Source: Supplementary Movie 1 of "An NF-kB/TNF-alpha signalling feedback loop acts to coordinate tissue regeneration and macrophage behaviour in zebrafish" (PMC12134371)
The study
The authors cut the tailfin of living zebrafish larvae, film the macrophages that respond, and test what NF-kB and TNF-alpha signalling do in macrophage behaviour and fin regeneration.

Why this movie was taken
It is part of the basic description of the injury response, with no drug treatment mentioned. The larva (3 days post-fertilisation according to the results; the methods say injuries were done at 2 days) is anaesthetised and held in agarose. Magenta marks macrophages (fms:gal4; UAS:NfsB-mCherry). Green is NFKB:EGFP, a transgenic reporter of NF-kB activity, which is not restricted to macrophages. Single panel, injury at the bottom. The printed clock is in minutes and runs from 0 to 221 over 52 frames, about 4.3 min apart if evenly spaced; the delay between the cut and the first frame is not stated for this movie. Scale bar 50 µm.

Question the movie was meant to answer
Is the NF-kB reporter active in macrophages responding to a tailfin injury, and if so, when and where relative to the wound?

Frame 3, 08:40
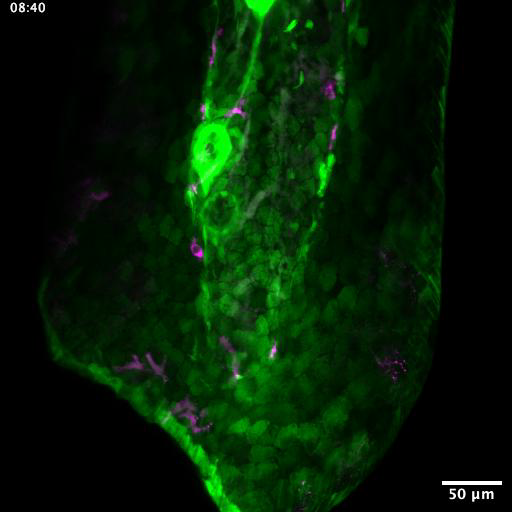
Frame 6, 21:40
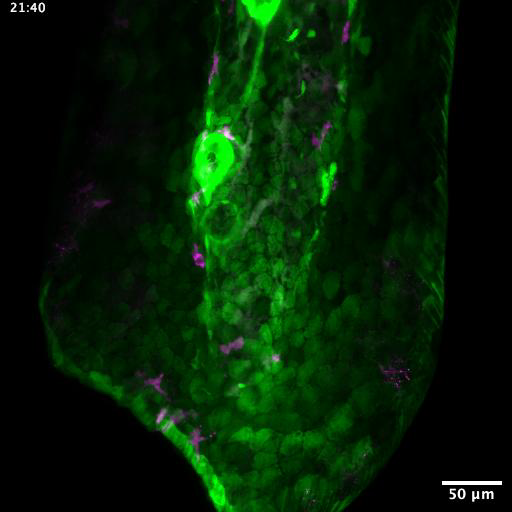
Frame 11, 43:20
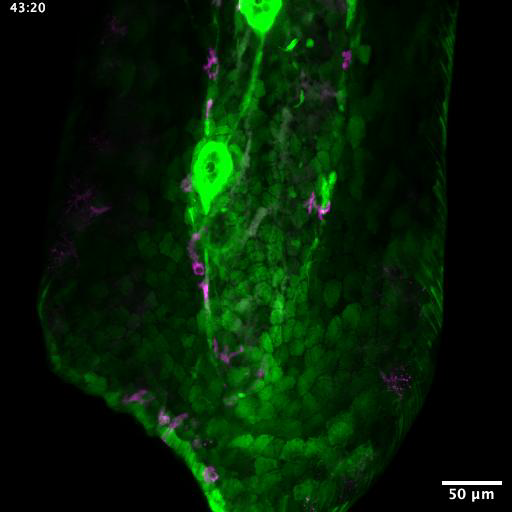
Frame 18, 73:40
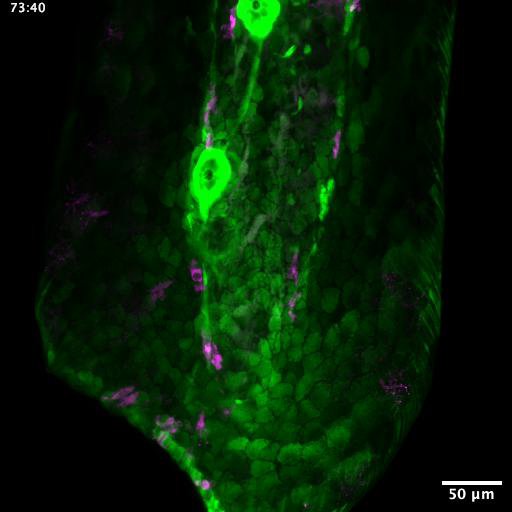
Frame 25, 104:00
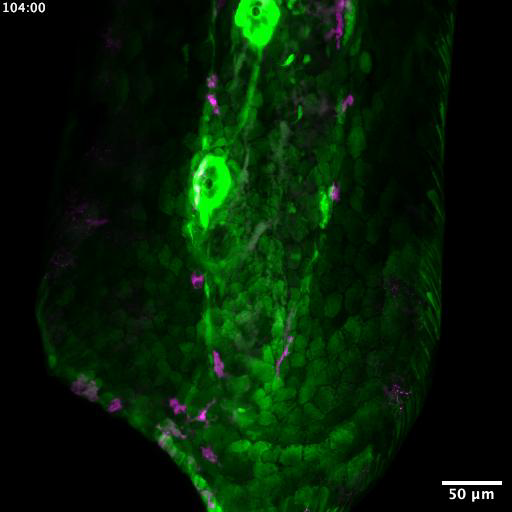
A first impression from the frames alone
Macrophage EGFP appears mainly next to the EGFP-bright stretch of wound epithelium, raising local induction or uptake of epithelial EGFP. The margin is not uniform: the inner stretch of the cut is EGFP-bright and the outer corner is dim from the start. The best EGFP-positive macrophages (47:40-56:20 and 134:20-138:40) are at or near the bright stretch. Corner-row macrophages stay mCherry-dominated despite long residence. The notes call activation uneven but do not tie it to epithelial zones. Local cytokine or damage signals could switch NF-kB on in both tissues. Alternatively, macrophages could engulf EGFP-filled epithelial debris and look positive without their own transcription, which would change the answer to the study's question. The cell that had patrolled from the corner side and withdrew with EGFP is a complication, and overlap biases detection near bright epithelium.

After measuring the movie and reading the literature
Bright wound skin makes macrophages look reporter-positive
Macrophages next to the brightest stretch of one cut fin look greener mainly because green skin overlaps them in the image: from frame 17 on, once standing background is cancelled, they show more green than those at the dim corner in only 12 of 34 frame pairs, while an early, brief green signal near the bright stretch remains unexplained.

What could not be tested comes first. This is one animal and one projected movie, without depth. There are almost no macrophages at the dim corner before frame 17, so the two zones cannot be compared in the first 65 minutes. Uptake and a local cue were not tested directly.

The first reader saw greener macrophages beside the bright inner stretch of the cut. The overlay does look like that: green in macrophage outlines is 90 there and 41 at the corner (114 and 54 outlines). But the reporter is strong in skin, and green in the outlines follows local background (r=0.93). Against the same place without a macrophage, the bright zone exceeds the corner in only 9 of 32 frames, and 20 of 95 bright and 8 of 44 corner outlines exceed what empty margin gives. Asking how much green moves when mCherry moves, which cancels standing skin signal, the bright band beats the corner in 12 of 34 frame pairs. Added signal is recovered equally in all zones, and the measure rises from 0.28 to 0.78 in tnfa:egfp Movie S2.

Some measurements went the other way. Ring and depth-matched contrasts favour the bright zone, but both are open to the brightness gradient. The hub at the upper end of the stretch exceeds the band in 25 of 34 later pairs, yet exceeds the corner in only 17 of 34.

The reader's two examples differ. At 47:40-56:20, green follows cell shape at the hub, with 7 of 7 pairs above 0.15 in frames 10-16. The band rises in the same frames, the cells are merged in the mask, and there is some drift, so I narrow this to an early, brief, unexplained signal near the bright stretch. At 134:20-138:40, the brightest green is a separate compact body followed in 51 of 51 frames, with little mCherry in 28.

The paper reports that only some macrophages become EGFP-positive and shows bright edge skin, one p65-positive macrophage, and green skin with no counted EGFP-positive macrophages under inhibitors. These favour the macrophages' own NF-kB activity where signal is real, but do not settle it. The nearest earlier work with this reporter, PMC8032883, describes wound-edge activation without comparing macrophages by zone.

What remains is a caution for this movie: judging macrophages by eye against bright skin can mislead. I did not test whether the paper's own counts are affected.

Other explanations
1) Own NF-kB reporter activity in one or a few macrophages at the upper end of the bright stretch. For: green follows cell shape, 7 of 7 pairs >0.15 in frames 10-16; the paper counts EGFP+ macrophages and shows a p65-positive one. Against: falls back within about 30 min, faster than EGFP should fade; frames 11-13 include drift. 0.5 for that signal.
2) Local cue acting on both tissues. For: the early rise is at the bright stretch. Against: 12 of 34 later pairs; the middle zone is lowest though its background exceeds the corner's. Early test impossible. 0.1.
3) Uptake of epithelial EGFP. For: macrophages overlap the bright edge. Against: no inclusion seen carried off; the one bright punctum is independent of macrophages; green skin persists with EGFP+ macrophages counted as zero under inhibitors, though inhibitors could also alter uptake. Untested directly. 0.07.
4) Bleed-through or colour-coding spill as the common floor of 0.05-0.15. For: similar in most zones. Against: blastema is -0.02 late. 0.5 as part of the floor; drift or cell motion against the skin could add to the early rise, 0.25.

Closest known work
Nearest: PMC8032883 (opened passages): same Tg(6xNFkB:EGFP) reporter, NF-kB-dependent GFP at the cut edge, neuromast GFP independent of NF-kB; cites NF-kB activity in wound-edge epithelium and in macrophages. Same: reporter, wound, both tissues. Differs: mean intensity of a wound region, no macrophage-by-zone comparison. PMC12134371 (source, opened): counts EGFP+ macrophages, no zones. PMC4521581 (opened): only some macrophages at the fin wound switch on tnfa:eGFP; other reporter. PMC10110399 (search abstract only): skin macrophages engulf axonal debris. Left as new: only a caution about overlap in this movie, and an unresolved brief signal.

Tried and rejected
Ring contrast (favours the claim): confounded by the brightness gradient across the margin. Depth-matched background (favours the claim): no corner null, bright null biased upward. Within-frame regression of green on mCherry: medians 0.17 corner, 0.24 bright, but bright null spans -0.37 to 0.67. Outer-band brightness time course: unstable. My earlier reading that the early rise was limited to the hub: withdrawn, the band rises too in frames 10-16.

